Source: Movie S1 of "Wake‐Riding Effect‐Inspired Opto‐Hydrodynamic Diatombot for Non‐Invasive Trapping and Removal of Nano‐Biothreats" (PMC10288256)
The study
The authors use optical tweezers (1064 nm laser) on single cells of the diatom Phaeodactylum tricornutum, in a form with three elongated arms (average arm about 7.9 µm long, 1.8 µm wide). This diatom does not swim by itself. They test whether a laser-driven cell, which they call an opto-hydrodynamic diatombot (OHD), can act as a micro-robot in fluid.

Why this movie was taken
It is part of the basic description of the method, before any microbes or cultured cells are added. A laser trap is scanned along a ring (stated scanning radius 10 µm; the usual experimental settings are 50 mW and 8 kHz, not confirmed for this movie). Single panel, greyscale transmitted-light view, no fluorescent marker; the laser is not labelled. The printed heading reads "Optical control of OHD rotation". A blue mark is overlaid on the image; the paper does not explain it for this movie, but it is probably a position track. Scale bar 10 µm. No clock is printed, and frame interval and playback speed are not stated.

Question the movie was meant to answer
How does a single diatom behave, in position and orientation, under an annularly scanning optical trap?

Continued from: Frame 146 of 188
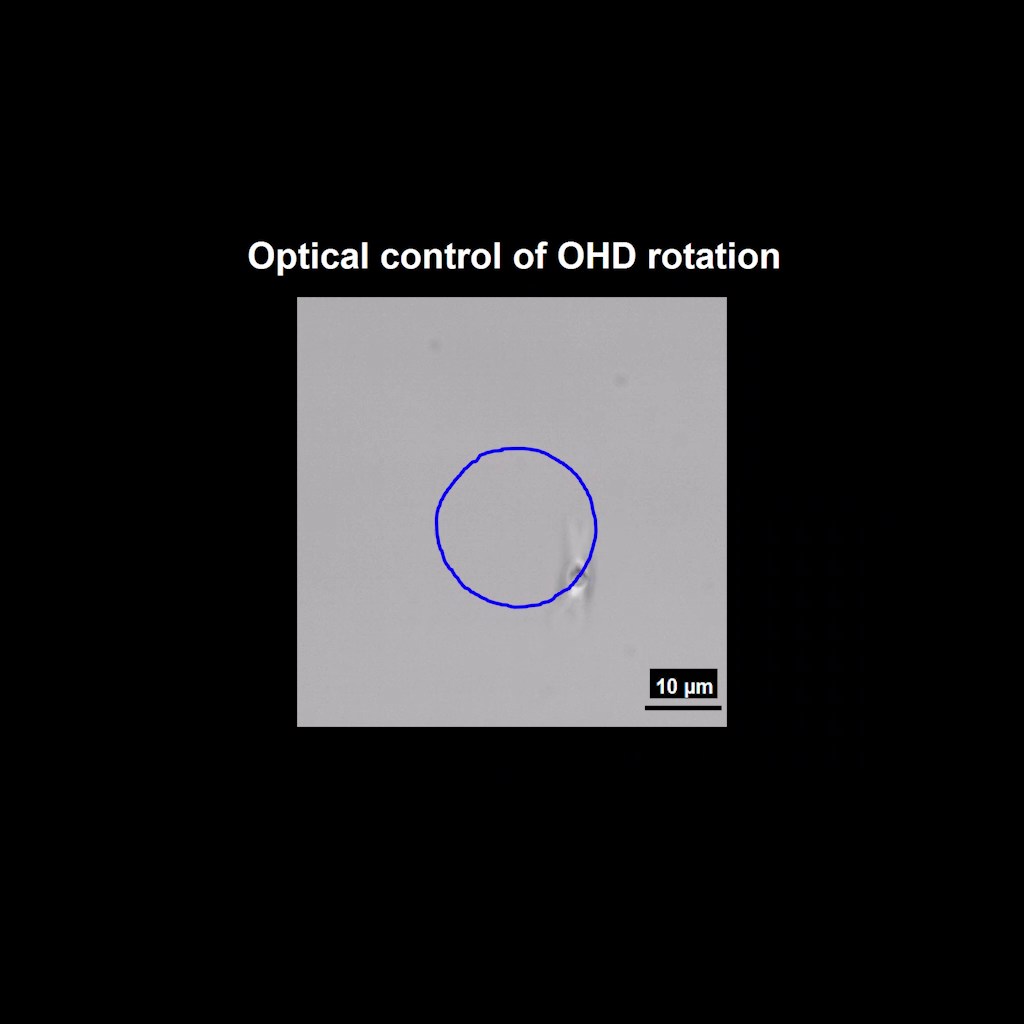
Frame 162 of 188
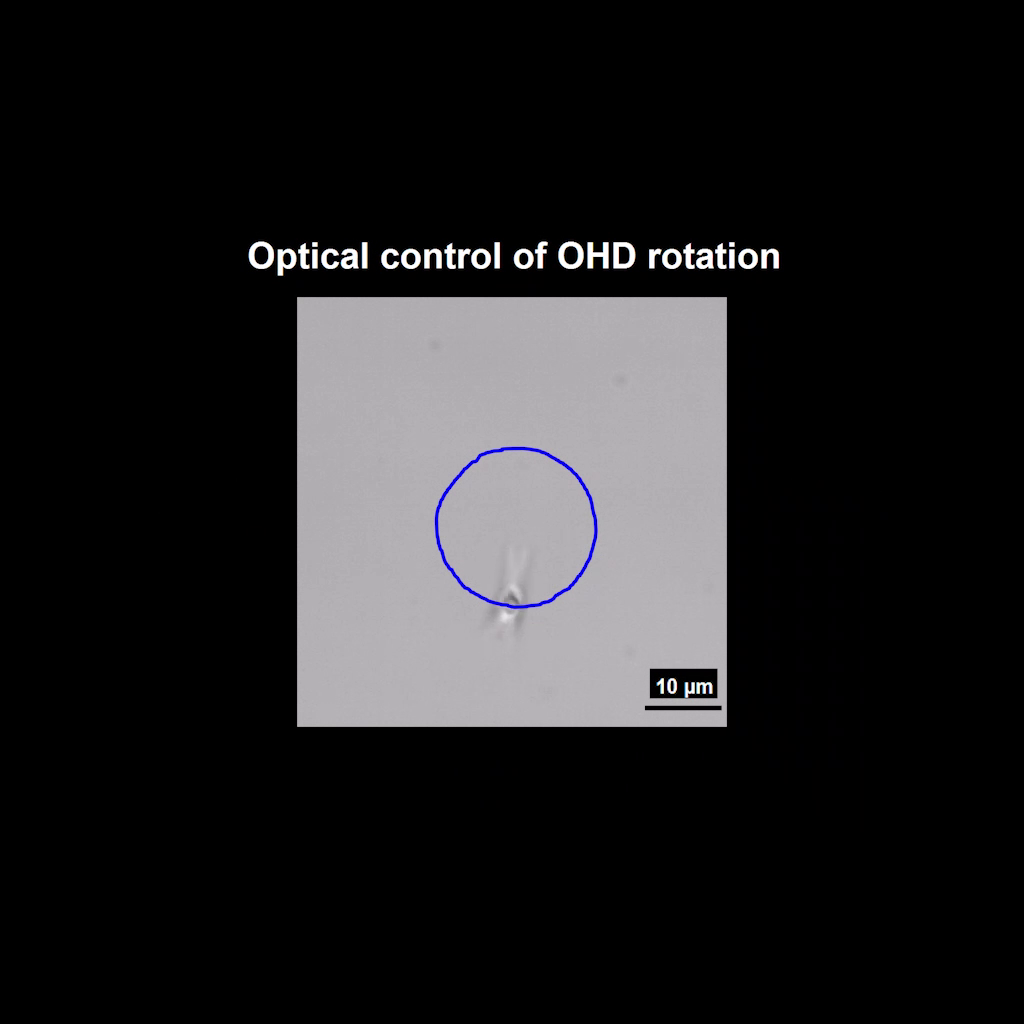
The ring trap carries the diatom through roughly 305° more, leaving it about 55° short of another full circuit from where this stretch began. The cell takes 4 µm steps throughout, apart from two intervals without movement that are repeated images. Its body stays within about a micrometre of the drawn loop.

The cell completes nearly a full rocking cycle. Its long arm swings about 25–30° against the orbit while its outer end lags outside the ring, barely turns while trailing along the path, then swings back 15–20° as the outer end lags inside. The cell thus ends within about 10° of its starting orientation, with almost no net spin.

Weak drag torque alone should not leave it so. A freely pivoting cell rocking this far would spend slightly longer turning with the orbit than against it and should gain roughly 7–10° each lap. Over more than five laps the arm instead returns to the same direction at each place, within a few degrees. Probably a weak restoring torque toward one direction, for example from beam shape or polarisation, acts together with drag; fixed unevenness in the light alone also remains possible.

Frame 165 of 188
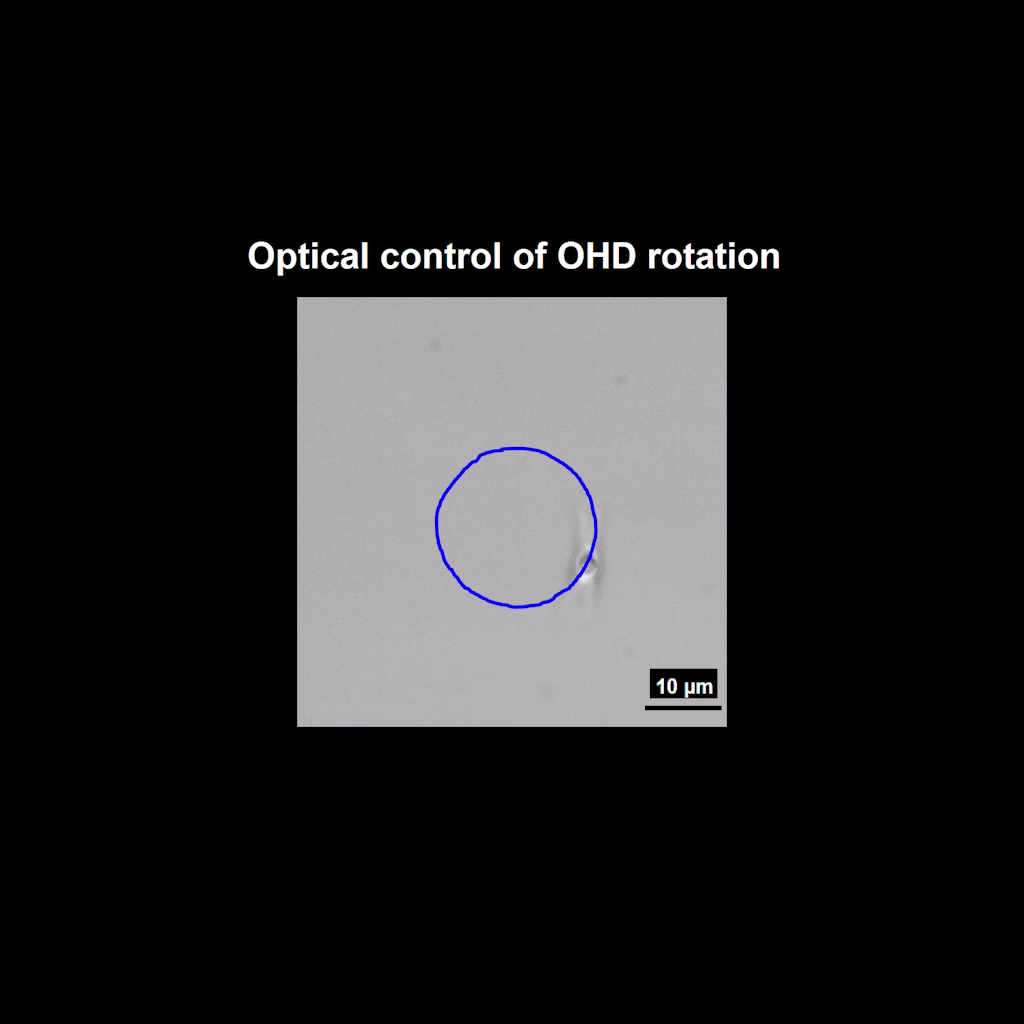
The ring trap carries the diatom another 65° or so, which closes the circuit it was about 55° short of. The cell takes three even steps of about 4 µm and stays within about a micrometre of the drawn loop.

The cell's long arm swings only about 10° with the orbit as its outer end lags inside the ring, and it begins to lead the body. This is the same part of the rocking cycle seen on earlier laps and fits weak drag torque on a body-gripped cell, held near one preferred direction, though fixed unevenness in the light still cannot be excluded. The opposite arms simply turn with it.

The cell shows no visible collapse or bending after repeated laps. In other work with 1064 nm traps, heating comes mainly from absorption by the surrounding water, about 1–4 °C per 100 mW [PMC5700206], so a rise of a few degrees at most is likely at the usual power. This view cannot show temperature or viability.

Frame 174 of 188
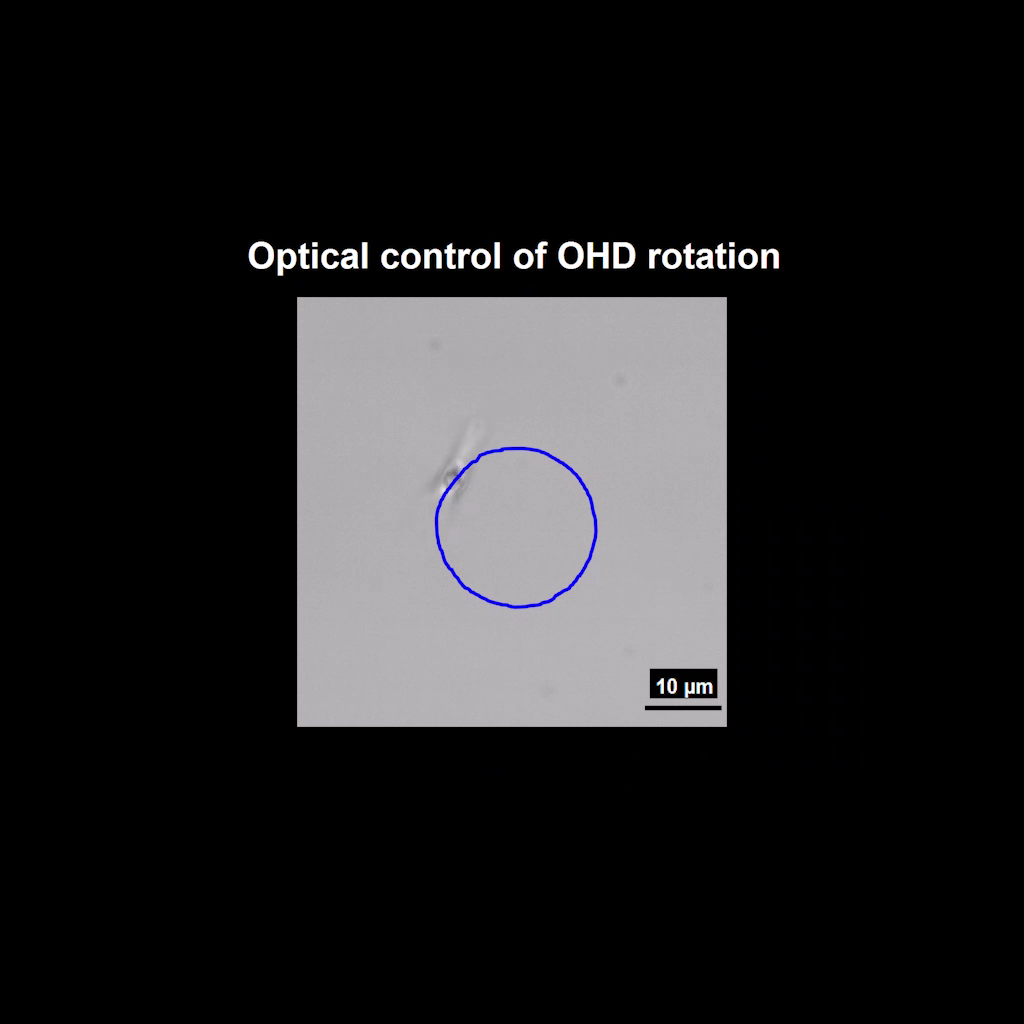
The ring trap carries the diatom almost half a lap further, and the cell makes the backward half of its rocking cycle. It advances about 4 µm per frame, with one shorter stretch that probably includes a repeated image, and its body stays within about a micrometre of the drawn loop. The optical push and viscous drag therefore remain balanced.

The cell's heading turns by about 170° with the orbit, while its long arm swings roughly 25–30° the other way. The cell thus starts with the arm leading and ends with it trailing, close to the line of travel. Most of the swing comes while the arm's outer end lags outside the ring, and it nearly stops once the arm trails. That timing again fits weak drag torque on a body-gripped cell, with a leading arm unstable and a trailing one stable. Because it recurs at the same part of the ring, fixed unevenness in the light remains possible.

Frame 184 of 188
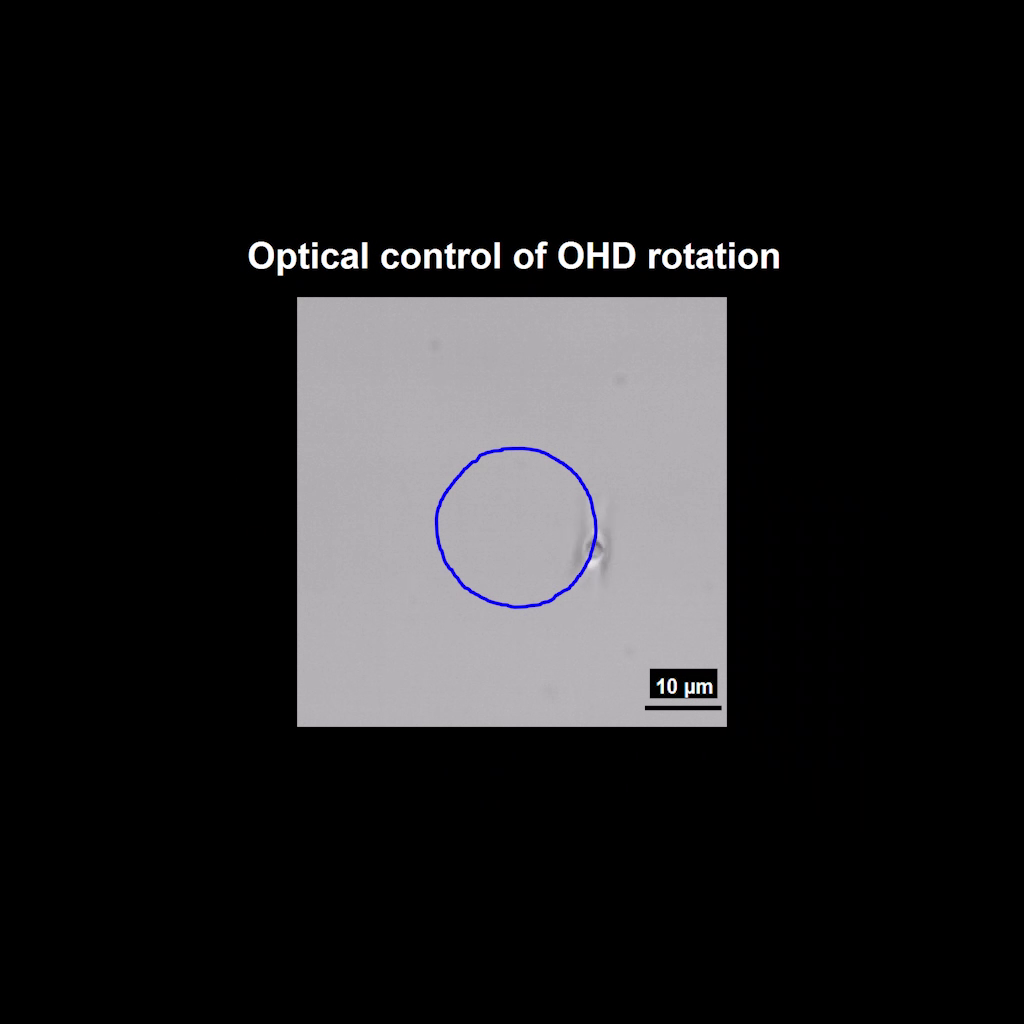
The ring trap carries the diatom a little over half a lap, about 195°, and the cell makes the forward half of its rocking cycle. It advances about 4 µm per frame, apart from the last interval, which is a repeated image, and its body stays within about a micrometre of the drawn loop. Its pace hardly differs whether it travels end-on or broadside to its long axis, although drag should be greater broadside. That suits a trap that moves round and sets the pace better than a constant push limited by drag.

The cell's long arm swings only about 20–25° with the orbit, mostly while its outer end lags inside the ring. It starts out trailing and ends up leading, roughly undoing the previous backward swing. The opposite arms turn with it at an unchanged splay; the track partly hides the long arm at the end.

The "rotation" in this movie is thus mainly orbital: the light sets the cell's position repeatably, while its orientation rocks with little net spin. Weak drag torque working against a preferred direction probably produces the rocking, but fixed unevenness in the light remains untested.

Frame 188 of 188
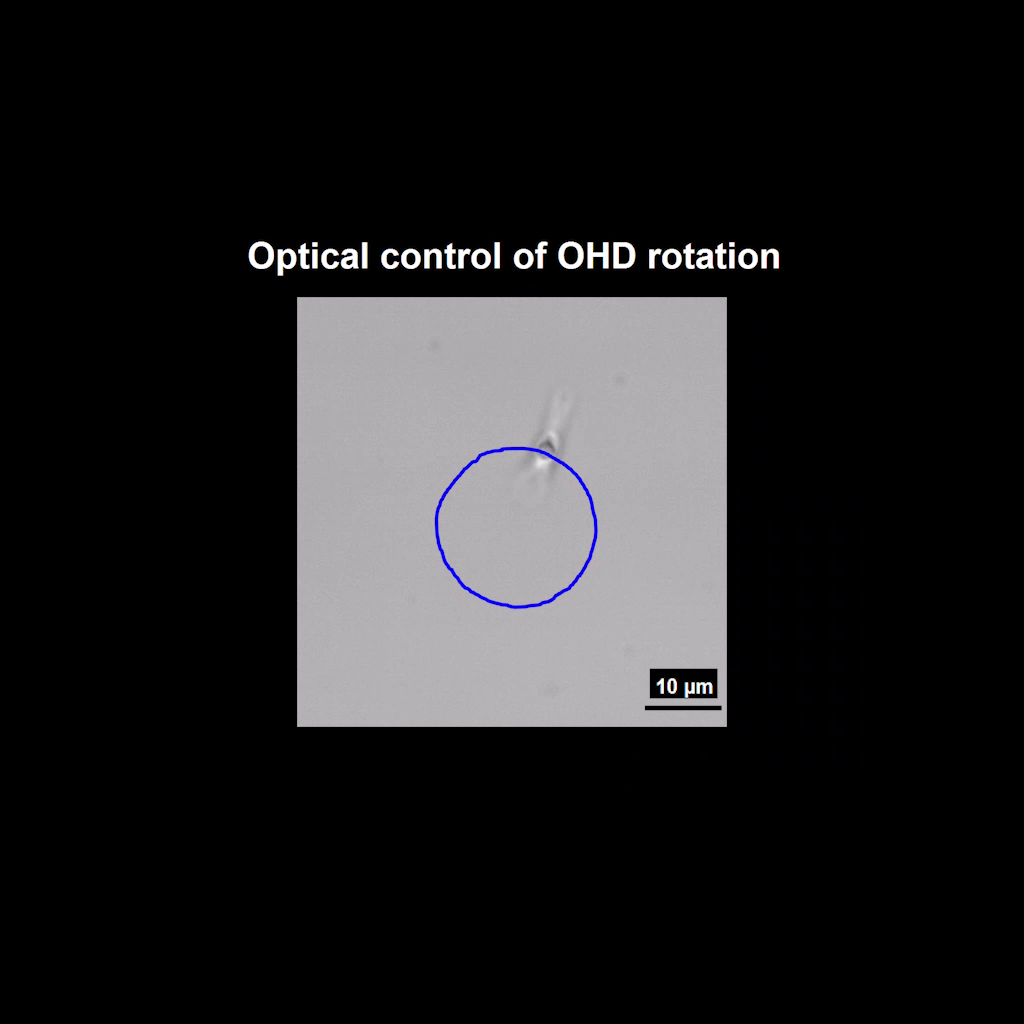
The ring trap carries the diatom a last 90° or so before the movie ends, and the cell begins another backward swing. It takes four even steps of about 4 µm, stays within about a micrometre of the drawn loop and finishes within about 5° of completing its seventh lap.

The cell barely turns at first, while its long arm leads along the path. As its heading bends away and the arm's outer end lags outside the ring, the arm swings roughly 10–15° against the orbit. It ends nearly across the line of travel, where drag torque on a body-gripped cell should be strongest.

Across the movie, the light thus controls the cell's position closely, while its orientation only rocks about one nearly constant direction. Drag alone would have let that direction creep round by roughly 50–70° over seven laps, but it stays within a few degrees, so an aligning torque of the light probably acts too. Reversing the scan could separate the parts: drag torque should reverse the swing at a given place, whereas a fixed optical torque should favour the same orientation there. The trap's release is not shown, so the expected immediate stop remains untested.

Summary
A non-motile triradiate diatom is carried around a ring, most plausibly by the scanned laser. Light probably grips the thick central body. No clock is shown, so times are frame numbers. The cell first appears at frame 63 and is already orbiting by frame 66. The first lap closes around frame 81, the second around 98, the third around 117, and by frame 188 the cell is within about 5° of completing its seventh. It moves about 4 µm per frame, apart from ten regularly spaced repeated images, and stays within about a micrometre of a circle of about 10.6 µm radius. Its pace differs by less than 1% between laps. The track is redrawn at frame 119, but the cell continues across that change without a jump.

The long arm does not turn with the orbit. It swings roughly 20–30° one way and back on each lap, returning to the same direction to within a few degrees over seven laps. Drag torque on a body-gripped cell, working against a weak optical alignment to a fixed direction, probably causes this; fixed unevenness in the light could too. The arms turn together as one stiff body, without clear bending.

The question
Under this drive, the cell's position is tightly guided, and it orbits the ring without spinning once per lap. Frames 63–81 show the first closed orbit, and frame 101 shows overlapping laps. The long arm's direction stays within a range of about 30° everywhere on the ring (frames 78, 101, 146, 188), so the heading's "rotation" is orbital.

The movie answers the position part clearly for this one cell and the in-plane orientation well, but tilt is hard to judge. It does not establish mechanism or speed: the laser is unseen, no time scale is given, and no release, reversal or laser-off control is shown. The cell's pace hardly depends on whether it moves end-on or broadside, which suits a trap that circles and sets the pace better than a constant push limited by drag.

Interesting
1. The cell rocks once per lap instead of aligning with the ring (clearest at frames 81, 110, 162 and 174). It turns against the orbit while the long arm's outer end lags outside the ring, and with the orbit while it lags inside, as drag torque predicts. I am confident of the rocking, less of its cause. Reversing the scan should reverse a drag-driven swing at a given place.

2. The rocking has an anchored centre. Drag alone should let the arm creep round by roughly 7–10° per lap, yet it drifts by less than half a degree, and the swing reverses slightly before the arm lines up with the path, as a restoring torque would cause. In another recording of the same study, a lone diatom keeps its long axis near a similar direction while its ring is moved about, which argues against local unevenness around one ring. I am fairly confident of a preferred direction, not of its origin; rotating the laser polarisation or the beam shape would test it.

3. The cell shows no visible collapse or bending after about seven laps, so its thin wall may tolerate these forces. I am fairly sure of the appearance but not of survival or physiology. Chlorophyll fluorescence yield, a viability dye and later division, compared with untrapped cells, would test it.

